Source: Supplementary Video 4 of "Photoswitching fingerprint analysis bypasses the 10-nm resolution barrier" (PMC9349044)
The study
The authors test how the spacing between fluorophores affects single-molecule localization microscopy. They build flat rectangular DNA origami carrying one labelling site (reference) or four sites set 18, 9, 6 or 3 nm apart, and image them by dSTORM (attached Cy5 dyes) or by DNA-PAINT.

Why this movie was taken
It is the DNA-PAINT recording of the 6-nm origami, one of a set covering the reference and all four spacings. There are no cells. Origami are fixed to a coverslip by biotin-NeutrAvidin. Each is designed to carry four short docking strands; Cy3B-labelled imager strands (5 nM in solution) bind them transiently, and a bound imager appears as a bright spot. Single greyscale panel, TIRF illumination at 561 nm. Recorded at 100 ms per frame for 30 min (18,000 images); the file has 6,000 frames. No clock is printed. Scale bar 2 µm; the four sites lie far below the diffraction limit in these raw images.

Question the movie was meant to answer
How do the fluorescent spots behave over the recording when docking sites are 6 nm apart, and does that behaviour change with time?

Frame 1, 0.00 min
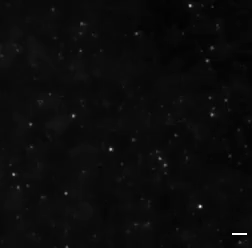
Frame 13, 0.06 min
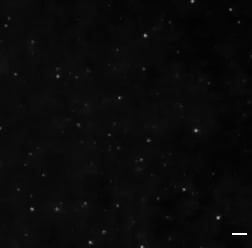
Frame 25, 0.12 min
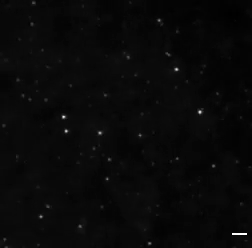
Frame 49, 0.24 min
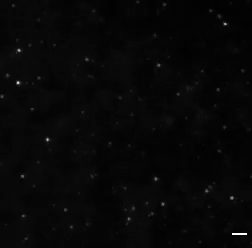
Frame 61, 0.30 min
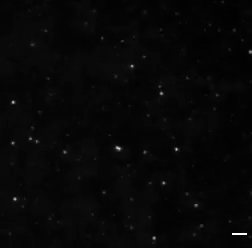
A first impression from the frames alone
The same origami is almost never seen to bind an imager twice. The frames show new positions lit in almost every image, and the notes find returns to old positions scarcely above chance. An assumed on-rate of about 10^6 per molar per second, 5 nM imager, four sites and a bound time near 0.6 s would light each origami about 1% of the time. The notes' estimate is about 0.1% or less. Two readings follow (inference). Tens of thousands of origami in a field about 33 µm wide would lie only 0.15 to 0.2 µm apart, close to the size of an origami. Alternatively, many spots are imagers sticking briefly to the coverslip rather than hybridizing. If so, much of the visible blinking would say little about 6-nm docking sites.

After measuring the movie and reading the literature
Flashes return to one spot barely above chance
In this recording 3,921 pairs of bright flashes share a position where about 3,600 would by chance, so real returns to a DNA tile are rare; part of the reason is that each tile is lit very seldom, and whether the other flashes are dye strands stuck to the glass was not tested.

The decisive controls are missing: no docking-free surface, origami count or raw recording was available. What follows measures returns; it does not show what the non-returning flashes are.

DNA-PAINT works because a docking strand is visited again and again, whereas a stuck imager usually leaves one flash. In the 6-nm movie, 11,567 bright flashes in 600 distinct images give 3,921 pairs within 133 nm at least three images apart; shifted copies of the same data give about 3,600. Returns are real but only 8-10% above chance, and the ten busiest positions carry nearly half of them. The excess is flat with delay, so drift is not hiding it. The test has power: it sees flashes persisting into the next image, clusters 95% of localizations in the matching dSTORM movie, and would find planted 1.2%-occupancy origami at about 46 times the observed level. All five DNA-PAINT movies have 75-92% chance coincidences, but the 18- and 3-nm movies return more clearly.

The first reader expected 1% occupancy. The paper's Fig. 1f implies about 0.05-0.1%, so 600 images should rarely catch one origami twice. That removes much of the surprise. It does not remove all: with every spot specific at 0.1%, returns should be about nine times commoner. At 0.05-0.1%, 6-29% of bright flashes in this movie could come from recurring origami, and similarly in the reference and 9-nm movies (3 of 5); in the 18- and 3-nm movies the share may reach 85% and 68%. A lower occupancy raises every share.

The dense-layer rival survives better than I first thought. It needs 147-169 origami per µm², but the EM images suggest that is only about 35-40% coverage. I disfavour it because the dSTORM sibling shows 0.44 positions per µm², a comparison that assumes equal preparation. Brief sticking is the likeliest source of the remaining flashes, at 0.4. Against it, the one-site reference has half the spots, recurring and other flashes decline together, and a study with this imager calls unspecific events rare.

Non-specific imager binding and its recognition by lack of repeats are known; Repeat DNA-PAINT is nearest. Extended Data Fig. 2 shows genuine clusters, and the dSTORM conclusion is untouched. Chance coincidences might colour the paper's DNA-PAINT statistics, but predicted gaps are too long and predicted event numbers differ between spacings where the paper's agree. Raw-data pair correlation at the 6,000-photon cut would decide it.

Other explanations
(a) Very dense origami. If all bright spots are specific, main needs 147-169 per µm², 77-82 nm apart. EM images show tiles of roughly 65 x 35 nm by eye, so that is only about 35-40% coverage: physically possible, not a full carpet as I first assumed. Against: over 300 times the dSTORM sibling's 0.44 per µm², and 0.012% occupancy, below the paper's. 0.15 alone; a moderately dense layer (10-30 per µm²) of sites lit 0.03-0.05% of the time, with some sticking, 0.25 (most plausible for 18 and 3 nm).
(b) Drift: against it are the flat lag profile, zero-centred peak and simulations; 0.03.
(c) Sparse sampling: explains few visits per position, but random thinning does not change the ratio of true to chance coincidences (inference); contributor, 0.15 as main cause.
(d) Noise or compression detections: chance share 92%, 86%, 99% at thresholds 15, 30, 50, so not only faint ones; 0.1.
(e) Hot pixels or stuck objects make the excess: dropping the top 10 sites lowers e from 0.0023 to 0.0013±0.0004 in main and to 0.0057±0.0005 in 18 nm. In main they carry nearly half of it, so the broad specific share may be smaller still.
(f) Docking sites destroyed after a visit: returns do not fall with lag or between halves relative to spot density; 0.07.

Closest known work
Nearest: PMC7820506 (opened by passages), Repeat DNA-PAINT: non-specific P1 imager events in unlabelled tissue, linear with imager concentration, brief in time, inseparable when sites are dense. Same phenomenon and logic; differs in sample (tissue, not origami on BSA-biotin).
PMC12982735 (opened by passages): separates non-specific events by times between bindings.
PMC11399092 (opened by passages): Cy3B on origami, bright time 0.35 s, kinetic fingerprinting of sticking; Cy3B is comparatively clean.
PMC6321339 (opened by passages): same imager sequence and dye on origami; calls unspecific events rare, which argues against a sticking majority.
PMC13197066 (opened by passages): models Cy5 fingerprints, not DNA-PAINT returns.
PMC5913233 (abstract only): incorporation and accessibility of origami strands.
Left as new: only the return-rate figures for these five movies.

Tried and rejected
Duplicate images (none). Drift between eight segments (no consistent displaced peak in main). Pixel-locking, by integer-shift null. Hot sites, dropping top 2 and 10. Thresholds 3-50, radii 1 and 1.5 px. First versus second half: no change in relative excess. Simulations truncated in a check were rerun in a check. Withdrawn after checking: 'full carpet' for the dense rival (EM), the 0.7 per µm² density (measured 0.44), and one common 5-30% share for all movies. Specific share from reference-to-four-site spot ratio dropped: density per field unknown.

